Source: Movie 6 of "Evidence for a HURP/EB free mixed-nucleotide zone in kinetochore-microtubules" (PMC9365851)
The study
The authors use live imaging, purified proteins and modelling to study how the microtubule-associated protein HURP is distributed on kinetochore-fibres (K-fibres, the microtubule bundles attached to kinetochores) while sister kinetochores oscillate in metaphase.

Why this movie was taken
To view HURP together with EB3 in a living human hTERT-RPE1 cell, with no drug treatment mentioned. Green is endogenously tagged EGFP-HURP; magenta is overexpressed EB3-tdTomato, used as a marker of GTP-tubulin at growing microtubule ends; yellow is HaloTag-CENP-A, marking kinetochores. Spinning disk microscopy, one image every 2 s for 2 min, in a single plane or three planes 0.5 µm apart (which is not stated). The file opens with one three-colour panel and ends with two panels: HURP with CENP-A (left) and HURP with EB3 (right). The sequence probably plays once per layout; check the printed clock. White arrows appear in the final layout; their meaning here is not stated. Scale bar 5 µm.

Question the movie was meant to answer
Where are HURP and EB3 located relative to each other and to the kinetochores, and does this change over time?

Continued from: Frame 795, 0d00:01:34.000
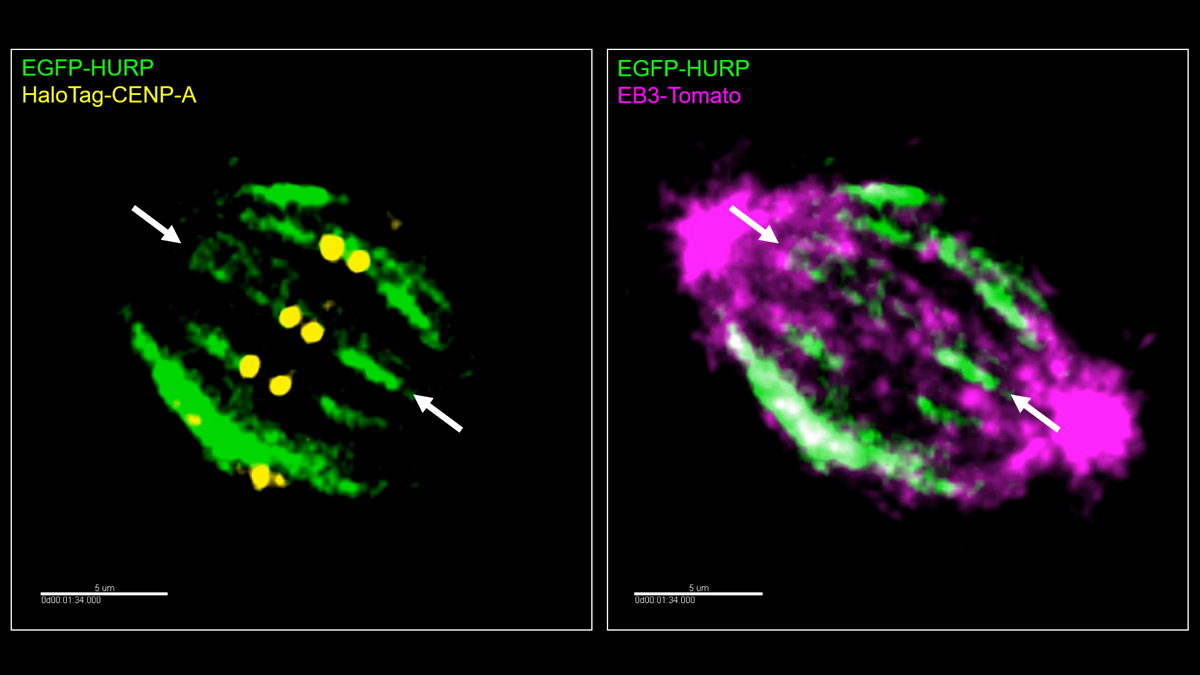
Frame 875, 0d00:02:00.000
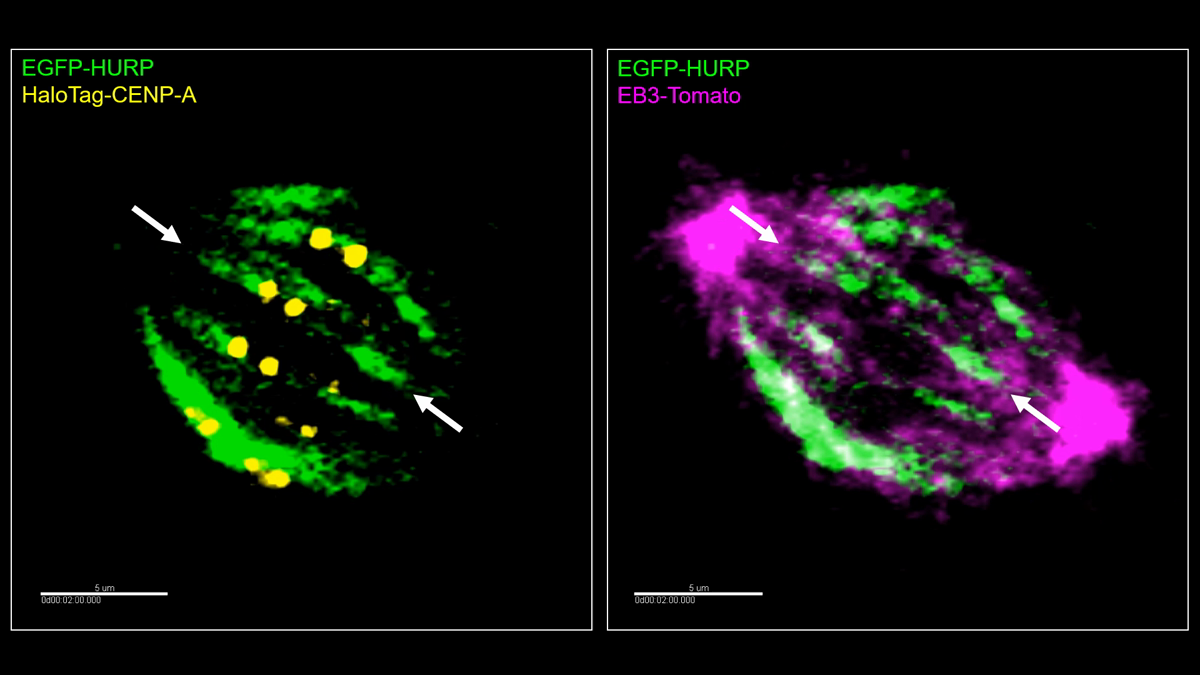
The boxed pair's leftward run re-stretches its centromere and leaves its right-hand HURP stripe behind, so the trailing K-fibre is probably still adding tubulin at the kinetochore. Both sisters travel steadily about 1.1–1.3 µm, the left one further, and spacing rises from about 1.0 to 1.3 µm. With the stripe and poles nearly stationary, the HURP-poor gap roughly doubles to about 2.6 µm. Ahead, the left sister reaches HURP that had looked faint; recruitment or refocusing could explain its return. Another HURP streak runs beside the trailing sister, probably on a neighbouring fibre, which limits how sharply the gap can be defined.

The lower pair continues leftward at nearly constant spacing, widening its trailing gap to about 2.5 µm. The upper pair stretches mainly because its left sister advances.

EB3 agrees with HURP about direction. It is raised within about half a micrometre of both trailing sisters, in every time point for the boxed pair, and shows no such peak beside their leading sisters, although it overlaps HURP ahead of the lower pair. EB3 falls away well before each stripe, so most of the wide gap is poor in both proteins. This replays the first pass rather than adding independent evidence.

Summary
In this metaphase spindle, sister kinetochores oscillate as one K-fibre shortens and its partner grows, and HURP and EB3 both follow that cycle, at different places. The central pair moves toward the left-hand pole during the first 22 s, with HURP close to its leading sister and about 2 µm of HURP-poor fibre behind at the start. It reverses at 22–28 s, and by 58–68 s it has travelled about 2 µm the other way and its right sister abuts HURP, so the asymmetry has flipped. From about 74 s it reverses again. The right-hand stripe then stays near its pole while the gap opens to over 1 µm by 1:34 and to about 2.6 µm by 2:00. EB3 gathers just behind whichever central sister is trailing. Tubulin addition at the trailing kinetochore and depolymerisation back to HURP-bearing lattice at the leading one explain this most simply. The lower pair behaves similarly on its own schedule, and a smaller pair beside the central one moves opposite to it; the upper pair moves little and keeps HURP at its right sister until late. The two layouts replay one 2 min recording.

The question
Largely answered for this cell. HURP occupies a K-fibre zone poleward of the kinetochore. This zone touches or nearly touches leading sisters, lies up to 2–2.6 µm behind trailing ones, and switches sides when the pair reverses. EB3 is strongest at the poles and speckled along the spindle, but averaged over each run it peaks within about 0.5 µm poleward of the trailing sister in the central and lower pairs, roughly 1.3–2 times the displayed signal farther along the fibre. It shows no such peak beside the leading central sisters, so it also switches sides. On trailing fibres the order from the kinetochore is therefore EB3, then lattice poor in both, then HURP. Earlier work likewise found EB3 biased toward kinetochores moving away from their pole, though weakly and in bursts (PMC4457160). There are exceptions: the small pair's trailing sister shows no clear EB3 peak, the upper pair's right sister has both proteins nearby, and HURP and EB3 overlap along the lower edge and ahead of some leading sisters, where superimposed microtubules could mix them. Strict exclusion on single microtubules is not shown.

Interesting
1. EB3 falls off by about 0.7 µm behind a trailing kinetochore while HURP can start beyond 2 µm, leaving up to nearly 2 µm poor in both. An intermediate lattice, perhaps with mixed nucleotide states, or slow HURP binding could explain it. HURP recovers after bleaching with a half-time of about 25 s in HeLa metaphase (PMC10361663), yet the central right-hand boundary hardly moves for about 40 s, so slow exchange alone seems less likely. Moderate confidence. Measure both proteins along isolated K-fibres at near-endogenous EB levels, and test HURP on GDP and GTP-like microtubules in vitro.

2. At both central-pair reversals, and at the small neighbour's, the leading sister backs off first and spacing falls (to about 1.0, 0.7 and 1.1 µm). Leading-fibre rescue may start the switch, perhaps when depolymerisation meets HURP-rich lattice. The order is clear here, but either sister can start a reversal in human cells (PMC4764575); HURP's role is speculative. Track many pairs, with HURP depleted or its binding altered.

3. Bundles differ: the upper-edge bundle, distinct from about 24 s, is HURP-rich with little EB3, whereas the lower edge carries both. Microtubule age or neighbouring-microtubule density may differ. Low confidence, because focus changes. Fast volumetric imaging with a tubulin label, or expansion microscopy, would test this.

